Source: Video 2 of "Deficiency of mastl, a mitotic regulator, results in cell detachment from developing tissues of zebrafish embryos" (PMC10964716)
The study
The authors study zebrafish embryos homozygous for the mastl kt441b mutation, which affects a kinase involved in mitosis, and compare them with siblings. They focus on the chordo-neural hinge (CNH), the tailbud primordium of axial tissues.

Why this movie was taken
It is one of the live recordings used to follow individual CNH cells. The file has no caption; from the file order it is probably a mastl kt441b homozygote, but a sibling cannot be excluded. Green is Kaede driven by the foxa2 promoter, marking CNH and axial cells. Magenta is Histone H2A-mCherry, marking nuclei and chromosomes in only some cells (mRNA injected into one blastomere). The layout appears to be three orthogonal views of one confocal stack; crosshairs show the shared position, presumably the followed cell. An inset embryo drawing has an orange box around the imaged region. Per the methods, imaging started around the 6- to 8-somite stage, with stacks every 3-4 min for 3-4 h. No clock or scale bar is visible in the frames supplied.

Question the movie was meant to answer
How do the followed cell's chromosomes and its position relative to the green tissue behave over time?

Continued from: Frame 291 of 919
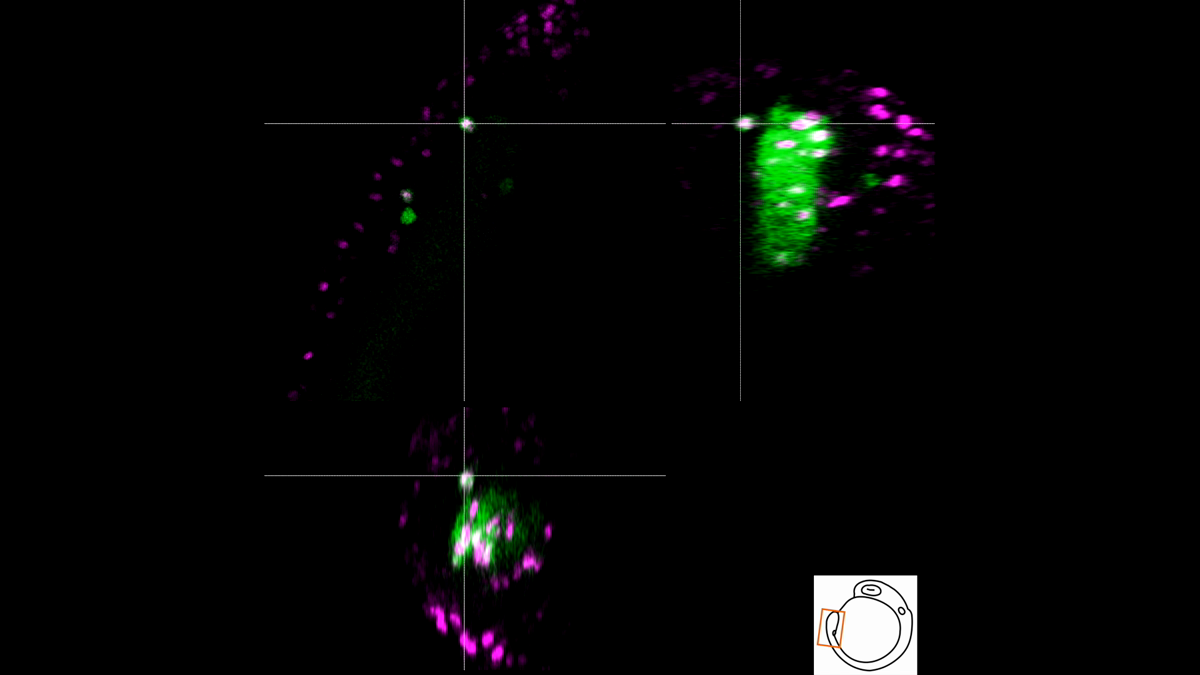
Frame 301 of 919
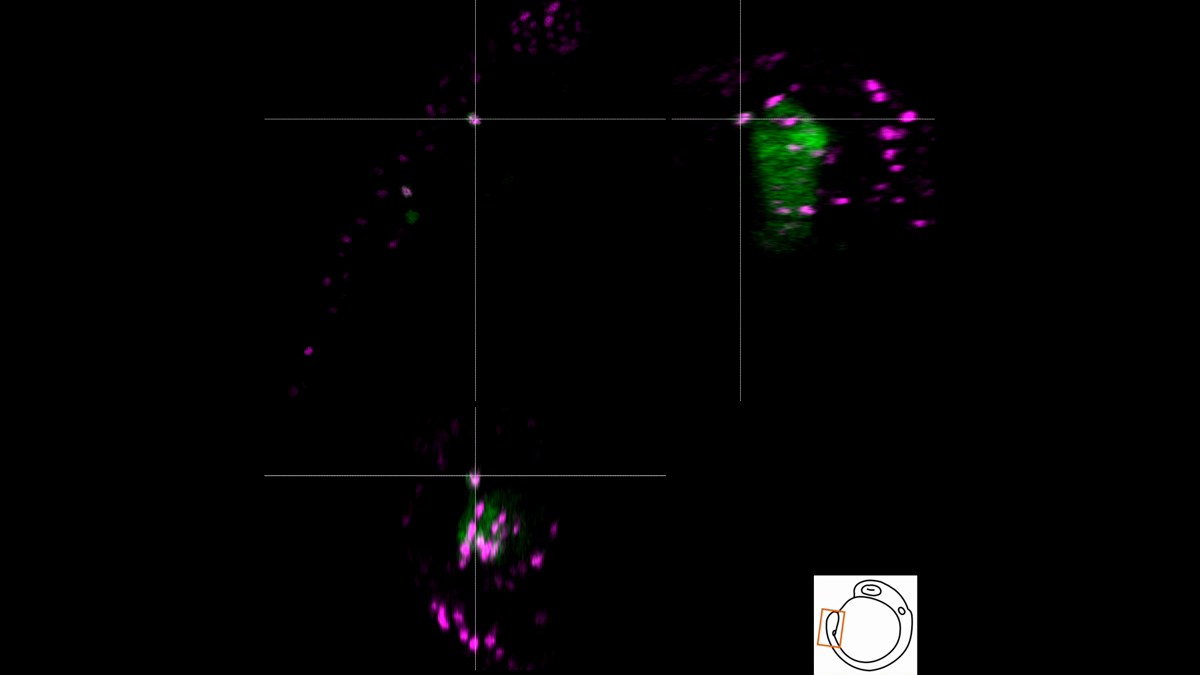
The followed cell stays just outside the CNH and slides sideways over its face. It moves farther sideways than the rod, and much farther than the surface nuclei or its probable sister, all in the same direction, so part of the movement is its own. In the side view, the gap between its H2A-mCherry nucleus and the rod's face and the reach of the Kaede-positive tip past it hardly change, so it neither rejoins nor separates further. Dimmer Kaede blurs this margin. Its small tailward advance is shared with the surface nuclei and reflects movement of the whole tail.

Kaede falls in the rod and in the displaced cells together, so the followed cell's fainter rim does not show loss of axial identity or of cytoplasm. Its chromatin remains one mass, slanted in the side view, with no separating sets or fragments. The lobed Kaede-positive cell trunkward also persists without visibly breaking up, which weakens, but does not exclude, the idea that it is dying.

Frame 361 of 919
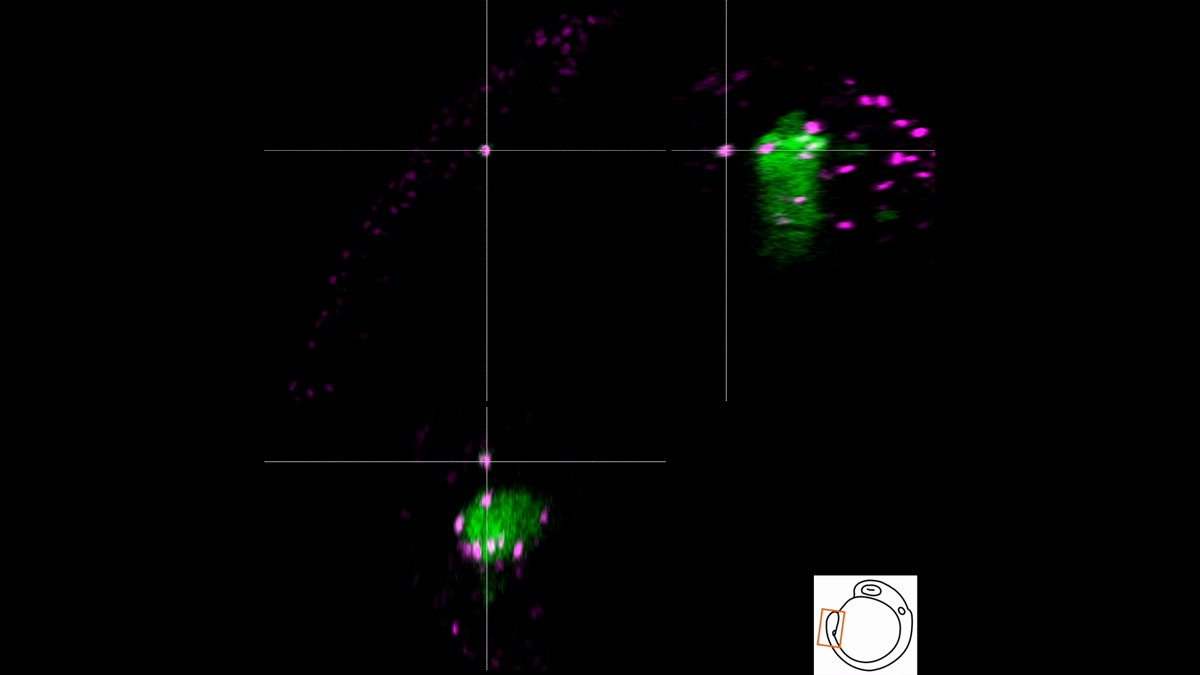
The followed cell is now moving outward from the CNH toward the tail surface, so it is separating rather than sliding over the axis. Both the side view and cross-section show a wider gap between its H2A-mCherry nucleus and the rod's face; most of this opens early and then holds. Because the nucleus itself shifts in depth, real separation is likelier than a sectioning effect. The plane through the cell now catches more nuclei of the probable surface epithelium and loses the displaced Kaede-positive cells, including the probable sister, which lies deeper. This fits a more superficial position. It could be crawling, or passively displaced by mesoderm; no protrusion is resolved.

Late in the interval the Kaede-positive tip reaches farther past the cell, suggesting that it lags the extending axis, while the final trunkward shift is shared with the whole tissue. The cell keeps a Kaede rim and one compact chromatin mass, so neither division nor fragmentation accompanies its displacement. Faint Kaede patches beyond the opposite face remain of uncertain origin.

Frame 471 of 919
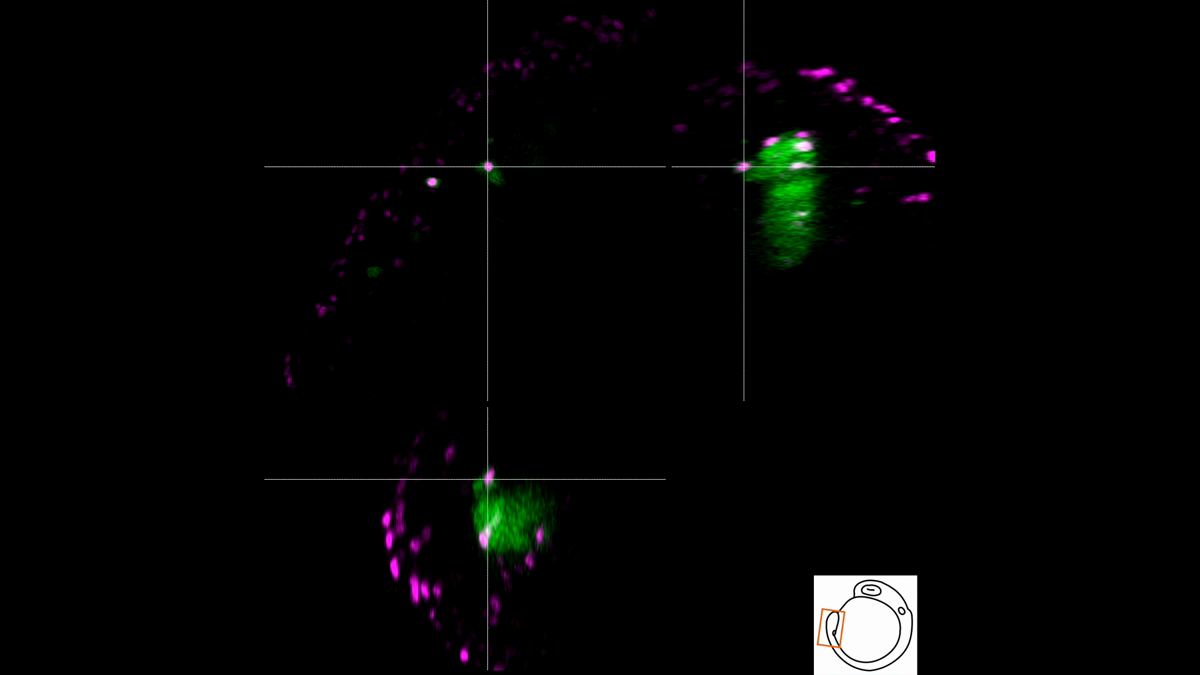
The followed cell comes back into contact with the CNH, so the detachment I described was not final. Its H2A-mCherry nucleus holds its depth through the first two-thirds of the interval, while a Kaede-positive shoulder bulges from the rod's face and tapers toward it, reaching it before the nucleus itself moves. The nucleus then shifts inward late, in a few small steps, ending against the shoulder in all three views. Contact therefore begins with the axial tissue reaching outward. Unlabelled CNH neighbours may be bulging out, or a tether from the cell itself may be pulling it in; a rod section through a slightly different plane could add to the bulge.

The same plane now shows another bright, Kaede-rimmed nucleus lateral to the rod. It matches the probable sister followed in the companion recording, still outside the axis and far from the shoulder. The sisters therefore differ here: one regains contact with the CNH while the other stays away.

Most of the trunkward shift is shared with the rod's tip. The chromatin becomes smaller from early on and briefly elongates toward the shoulder, yet stays one mass, so neither division nor fragmentation is shown.

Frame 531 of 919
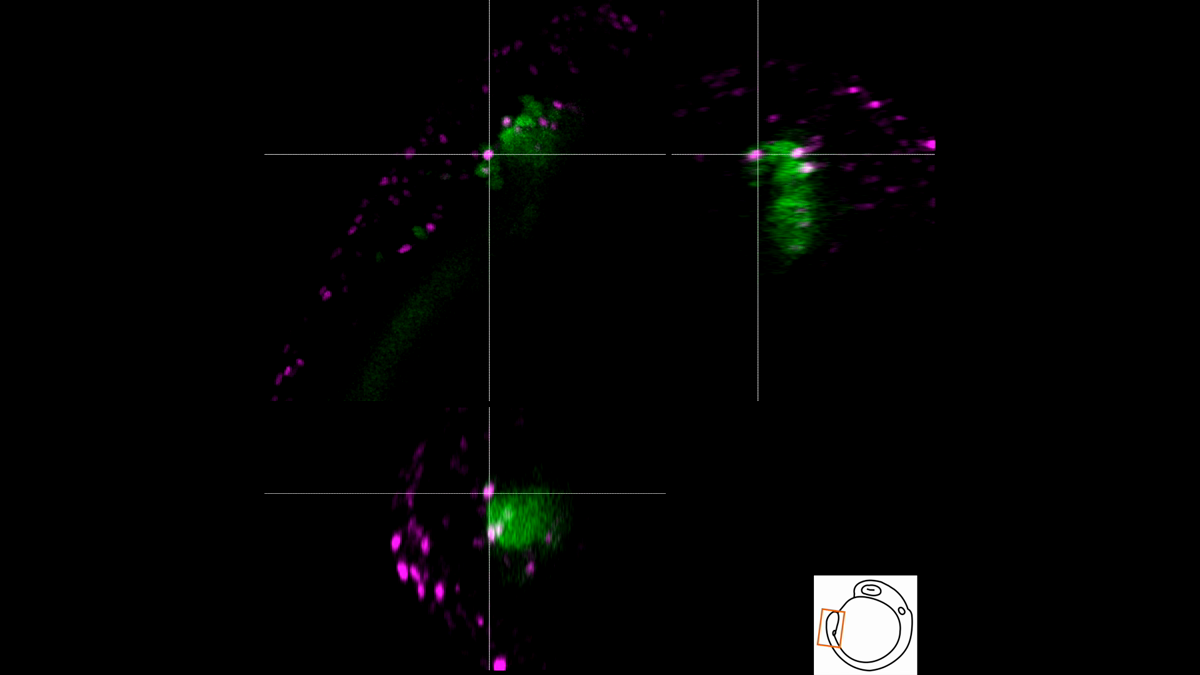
The followed cell stays at the CNH margin but shifts around it, from the rod's face to its lateral corner. In cross-section, its H2A-mCherry nucleus ends at one edge of the Kaede-positive rod. Two steps inward in depth exceed the rod's own shift, so contact or near-contact persists without re-entry. The rod itself moves sideways past the cell, so tissue rolling or carriage may explain this as well as crawling.

The deeper plane resolves a small cluster of lobed Kaede-positive cells just trunkward of the followed cell, one with a weakly labelled nucleus. The "shoulder" I described earlier therefore probably includes a few loosely attached axial cells, rather than a single extension of the rod. Weakened cohesion at this margin is a possible cause. That nucleus is not the probable sister, which lies well lateral.

The tip appears to recede in the side view because that section now grazes the rod's lateral edge; the other plane shows it well beyond the cell. The chromatin remains one compact mass without separating sets or fragments.

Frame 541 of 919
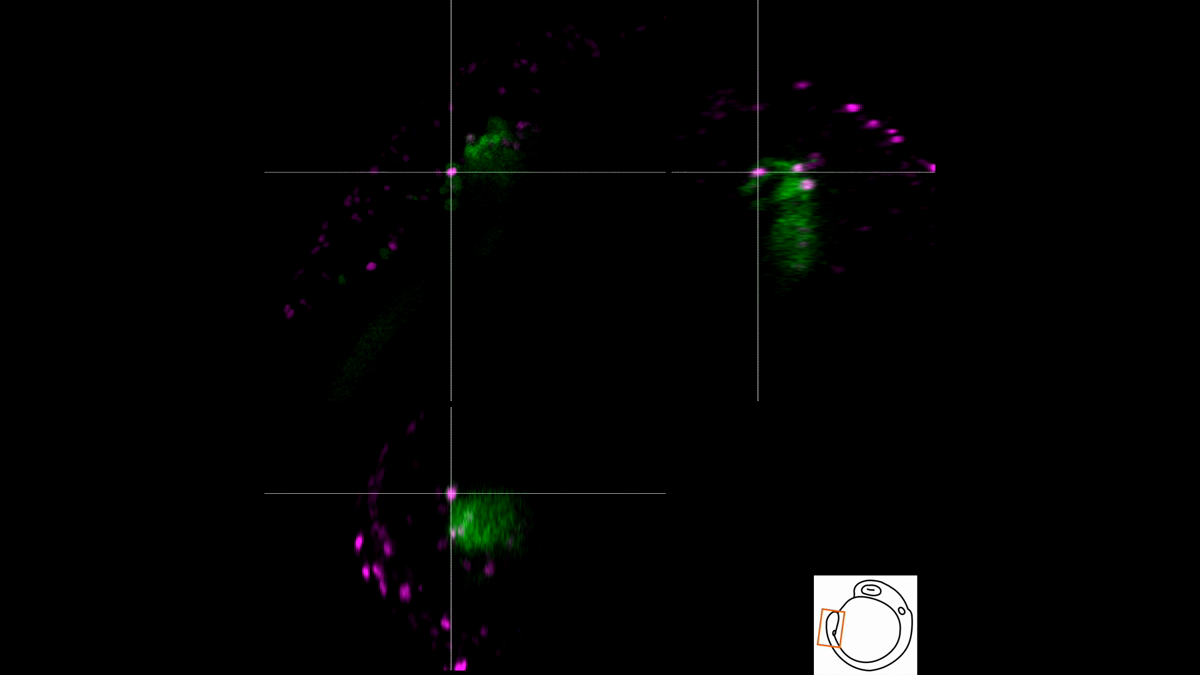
The followed cell holds its place at the CNH's lateral corner. Its H2A-mCherry nucleus, the labelled CNH nuclei, the displaced Kaede-positive cells trunkward and the surface nuclei all shift together by nearly the same amount, and the cell keeps its depth. This is probably movement of the whole tail or reframing, not migration.

What changes is how the cell's link to the axis appears. In the side view, a Kaede-positive arch now joins the rod near its tip to the cell and continues a little beyond it, with a dark cleft between arch and rod on the trunkward side. This supports a loosely attached margin, held either by a stretched process or by a chain of foxa2-lineage cells. A slightly different section could also reveal a cleft that was already there.

The lobed cluster stays just trunkward, dimmer along with the rod, and its labelled nucleus is no longer clear. The followed cell's chromatin remains one compact mass, so neither division nor fragmentation is seen.

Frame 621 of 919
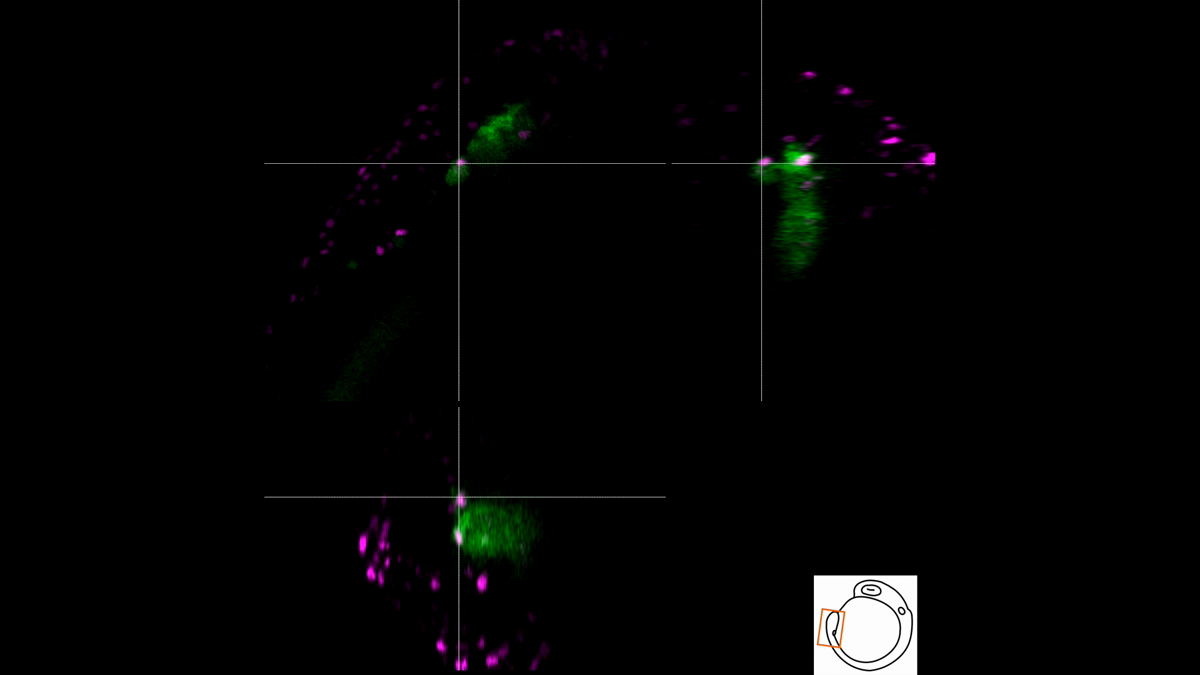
The followed cell stays held loosely at the CNH's lateral corner, beside another axial cell. The lobed Kaede-positive material just trunkward of it gathers into one smooth oval body by the middle of the interval and stays that way. The followed H2A-mCherry nucleus sits at the oval's tailward end, facing the rod, and a second, much weaker nuclear signal lies inside the oval. The oval is therefore probably a neighbouring foxa2-lineage cell that has rounded up, rather than the followed cell's own cytoplasm, although some of that cytoplasm could overlap it.

The arch in the side view gives way to a short Kaede-positive bridge over the same period, so it was not a stable process; section changes may contribute. Contact with the axis persists, but the rod's tip advances somewhat farther tailward than the cell, suggesting that it lags axial extension. Its own displacement is largely shared with the other displaced cells.

The followed chromatin remains one mass, smaller and dimmer at the end, with no separating chromosomes or fragments. The neighbour's rounding could precede mitosis or death, or only reflect release from its contacts.

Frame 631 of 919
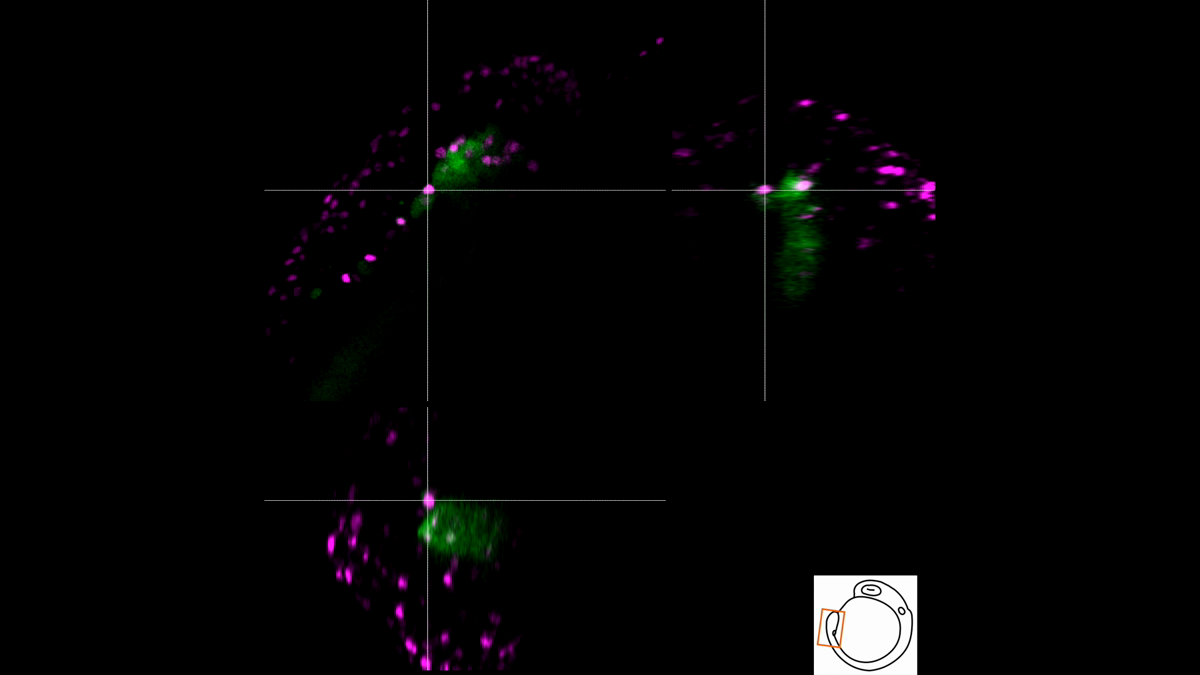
The followed cell keeps its loose attachment to the CNH without re-entering it. The Kaede-positive oval behind it is now narrower and trails a little farther trunkward. Its own weak H2A-mCherry nucleus is clearer, just behind the bright followed nucleus at the rod, so these are two cells in a short chain at the margin. The narrower outline weakens my suggestion of mitotic or dying-cell rounding; this neighbour may be stretched between its contact and surrounding tissue, although a slightly deeper plane could change its outline.

Most of the displacement is shared with the rod, displaced cells and surface nuclei, so the whole tail probably moved or was reframed. In cross-section the rod slips slightly farther sideways beneath the followed cell, and a dimmer Kaede-positive bridge still joins them in the side view.

The chromatin looks larger and brighter, but so do many labelled nuclei, so this does not show condensation. A bright labelled nucleus also appears a short way trunkward. It matches the probable sister followed in the companion recording, coming into this plane and now closer than before, so it is not a new daughter.

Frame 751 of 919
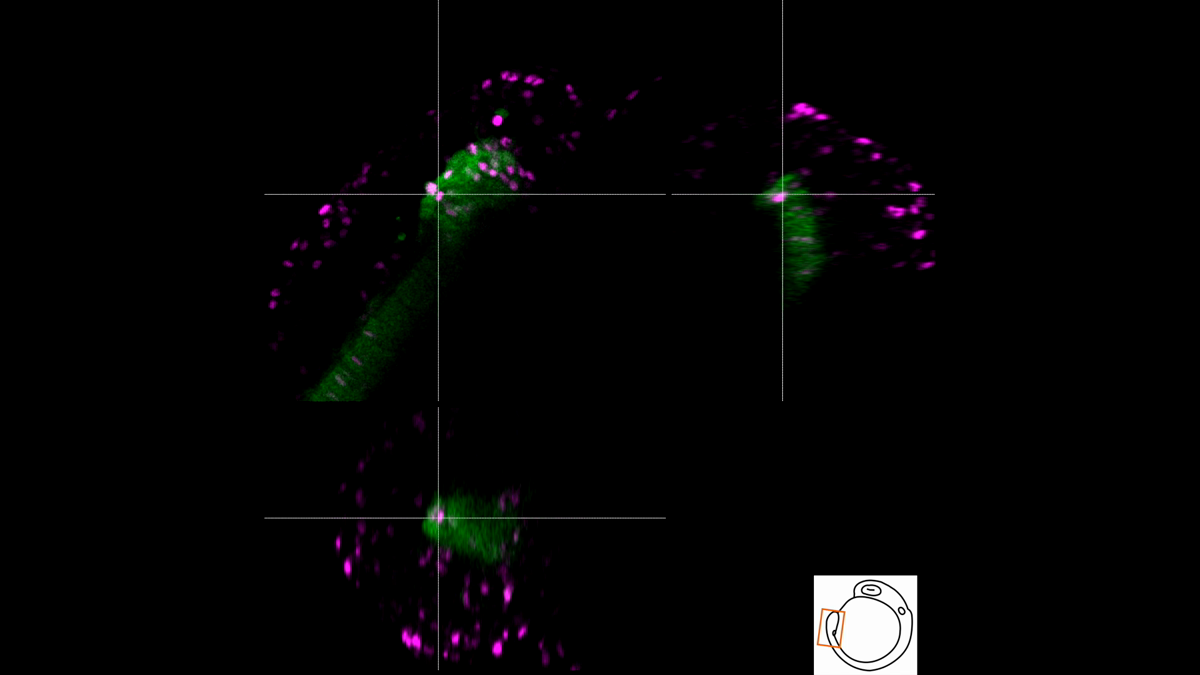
The followed cell rejoins the CNH, so the loose attachment I described was reversible. Its H2A-mCherry nucleus moves inward in steps, closing the gap to the rod's face in the first half and ending inside Kaede-positive tissue, though still near its lateral edge. In the side view the rod's face shifts less than the nucleus, so the cell's own displacement contributes; Kaede-positive cells also project outward around it near the tip. Re-adhesion or intercalation probably draws it in, though a tracking switch remains possible where it meets a deeper labelled neighbour.

A paired nucleus lies beside it by the end. Because that deeper neighbour had already converged with it, and no chromosome sets separate, this is not evidence of division; nor is it the probable sister, which stays trunkward and lateral. The weakly labelled Kaede-positive neighbour behind the cell is drawn out along the rod's edge, then merges into its corner, so more than one cell may be rejoining here.

The deeper plane shows notochord with crosswise nuclei trunkward, and another Kaede-positive body beyond the tip, next to a bright nucleus. It could be a displaced axial cell, but its departure was not seen.

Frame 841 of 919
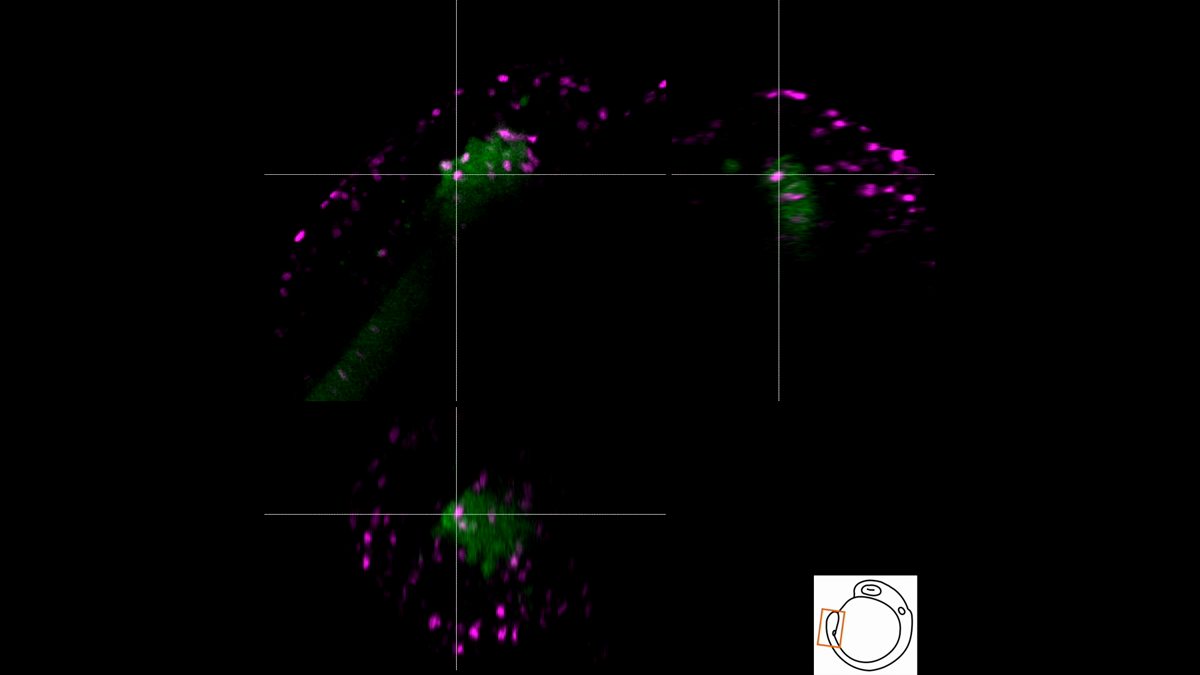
The followed cell stays incorporated in the CNH, so its return now looks like lasting re-adhesion rather than brief contact. Its H2A-mCherry nucleus remains within Kaede-positive tissue in all three views, near the lateral edge and at about the same distance behind the tip. It and the tip advance by similar amounts, so it is probably carried with the extending axis.

The paired nucleus gradually moves outward from it, mostly in the first two-thirds of the interval, which shows two distinct nuclei. Since they had converged earlier, separating neighbours are likelier than daughters. A labelled nucleus appearing just trunkward and deeper in the side view probably entered the section, because no chromosome sets separate.

Cohesion at this margin still looks incomplete: late on, a Kaede-positive body appears beyond the rod's outer face, with a dark gap between them. It could be another detaching axial cell, but the section has shifted sideways. Beyond the tip, the Kaede-positive body persists while the bright nucleus beside it abruptly disappears, so the two may belong to different cells.

